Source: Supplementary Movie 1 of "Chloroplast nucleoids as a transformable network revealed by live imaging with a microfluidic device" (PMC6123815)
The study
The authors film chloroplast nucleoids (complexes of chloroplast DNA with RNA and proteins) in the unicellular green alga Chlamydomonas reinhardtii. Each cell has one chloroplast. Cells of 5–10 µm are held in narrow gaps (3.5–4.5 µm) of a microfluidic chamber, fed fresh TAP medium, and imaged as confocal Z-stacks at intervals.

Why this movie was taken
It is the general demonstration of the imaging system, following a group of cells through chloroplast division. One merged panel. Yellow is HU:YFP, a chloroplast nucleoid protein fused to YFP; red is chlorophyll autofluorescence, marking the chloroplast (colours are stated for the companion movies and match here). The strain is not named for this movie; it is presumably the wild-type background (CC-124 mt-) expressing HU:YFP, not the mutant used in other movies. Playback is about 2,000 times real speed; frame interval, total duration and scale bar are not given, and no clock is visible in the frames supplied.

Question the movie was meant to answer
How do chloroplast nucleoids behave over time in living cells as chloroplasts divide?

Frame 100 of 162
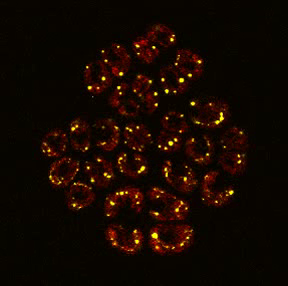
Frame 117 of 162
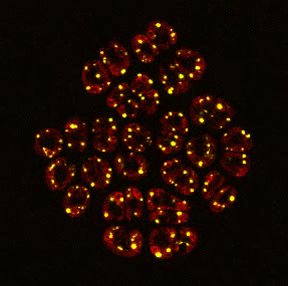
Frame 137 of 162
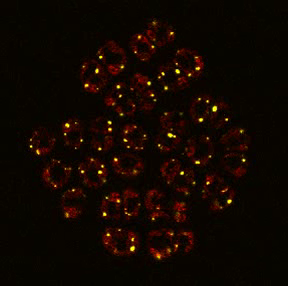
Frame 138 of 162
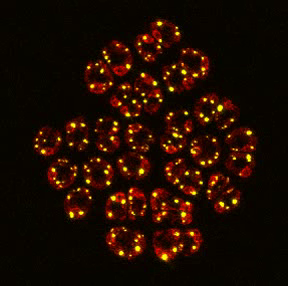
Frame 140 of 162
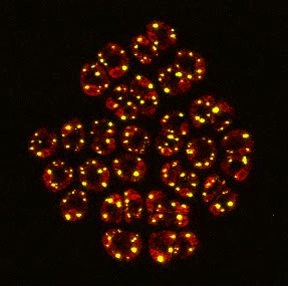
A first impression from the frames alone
A chloroplast goes through the strand-to-globule cycle and cup closure without being cut. Seen: this cup closes from a C to a ring, briefly carries a nearly continuous HU:YFP strand (103-104), and then shows beads and lasting globules. No clear furrow appears by frame 157, while its three sisters divide. Inference: nucleoid spreading and recompaction may be timed by a division programme or replication cycle rather than caused by the constricting furrow. The cell may be delayed or may have aborted division. This is a natural exception that separates the two processes.

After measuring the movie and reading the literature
Chloroplast DNA spreads, partly regathers, without visible split
In one algal cell that did not visibly split while its three sisters did, the chloroplast DNA clumps drew into a beaded chain and then only partly gathered back into clumps.

What could not be tested comes first. There are no Z-stacks, so a hidden cut cannot be excluded, and the movie ends before later cleavage could be seen. The key test that could be run, whether the DNA fully regathers, came out against the first reader.

Chlamydomonas keeps its chloroplast DNA in a few globules. The source paper shows them loosening hours before division, spreading as a network, and fusing after the chloroplast is cut. A cell that did all this uncut would separate the two processes.

The lower-left cell of the lower brood is one of four sisters, and the only one without a visible cut by frame 161. A furrow score agrees but misses one of three visible cuts. At 103-104 its nucleoids form a chain 34-36 pixels long. The chain is beaded, and continuity is a matter of resolution. By about 119-125 two large globules stand at the base and persist.

The regathering is partial. The share of signal near bright maxima goes from 0.59 to 0.70 and ends at 0.66. The same measure rises from 0.40-0.58 to 0.81-0.86 in four of four mother broods, and to 0.86 and 0.89 in the two cut sisters measured. The number of maxima returns to 11-12 and the top three spots lose share. So this cell looks stalled or late, not finished.

Other corrections follow. The cup is open during the chain and never clearly seals. Nine of ten cells examined by eye are uncut at the end, so this is no lone exception; their regathering is mixed. The start of dispersal overlaps a refocusing. My earlier counts for drifting left-brood cells are withdrawn.

What stands is narrow: in this one cell, dispersal and partial regathering were seen without a visible cut. That dispersal precedes cleavage is already in the paper and its Movie 2. The moc mutant in Fig. 3 divides while its nucleoid stays compact. Arabidopsis YLMG1 overexpression shows networks with impaired division. Size-dependent lateness is known in colonies, and this cell was the smallest of its brood. A clock, a replication trigger or an aborted division is untested. That cleavage itself helps regathering is not excluded, and the weaker regathering here leans that way, with one uncut cell against two.

Supplementary Fig. 1b prints this cell without comment. I rate it a new case of a known kind, of modest interest; longer filming with Z-stacks would decide.

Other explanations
1. Growth-phase remodelling unrelated to a division attempt (about 15%). For: 9 of 10 examined cells are uncut at the end and several carry bead rings at 97-107. Against: chain and size resemble the sister that then divided.
2. Cut hidden by projection or in the image plane (about 10%). For: no Z-stacks, and the furrow score misses 1 of 3 visible cuts. Against: sister cuts cross the plane, cells are flattened in 3.5-4.5 um gaps, one central hole persists, and the cell lacks the strong recompaction of the cut sisters.
3. Complete nucleoid cycle run by a clock without cleavage, the first reader's case (about 10%). For: chain resolves and two globules persist. Against: bright share reaches only 0.70, maxima return to 11-12, top-three share falls.
4. Pure focus or resolution effect. For: refocusing at 97-103. Likely explains the apparent continuity, unlikely the whole change.
5. Cleavage promotes recompaction. Not excluded, and the weaker recompaction here is in its favour, but 1 uncut against 2 cut sisters cannot show cause.

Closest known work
PMC6123815 (opened, source, nearest): same marker and the same disperse, network, fuse sequence, with dispersal before cleavage. Left as new: one wild-type cell with dispersal and partial recompaction but no visible cut.
PMC2923531 (opened in passages): AtYLMG1-1 overexpression in Arabidopsis gives nucleoid networks with impaired chloroplast division; knockdown clumps nucleoids without affecting division. Shows the two can separate, in a perturbed plant.
PMC12306439 (opened in passages): Chlamydomonas microcolonies lose synchrony and division depends on size; explains a late sister, no nucleoids imaged.
PMC8081180 (not opened, abstract only): nuclear replication control.

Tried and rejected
Effective signal area: follows brightness and the display change at 138. Automatic centroid tracking of left-brood cells: drifted, so its late counts and furrow scores there are withdrawn, replaced by hand-set centres. Count of maxima as a recompaction test: fails lastingly in the cut sisters and in 2 of 4 mother broods, so bright share was used. In a check, comparing 8 other uncut cells, share in the top three spots recovers by at least 0.1 from its lowest value in A, D, E and H, not in B, F or the ring, and is erratic in G: mixed. Upper-right sister not measured for bright share. Hours not estimated, no clock. Literature searches found no report of this event; weak evidence.

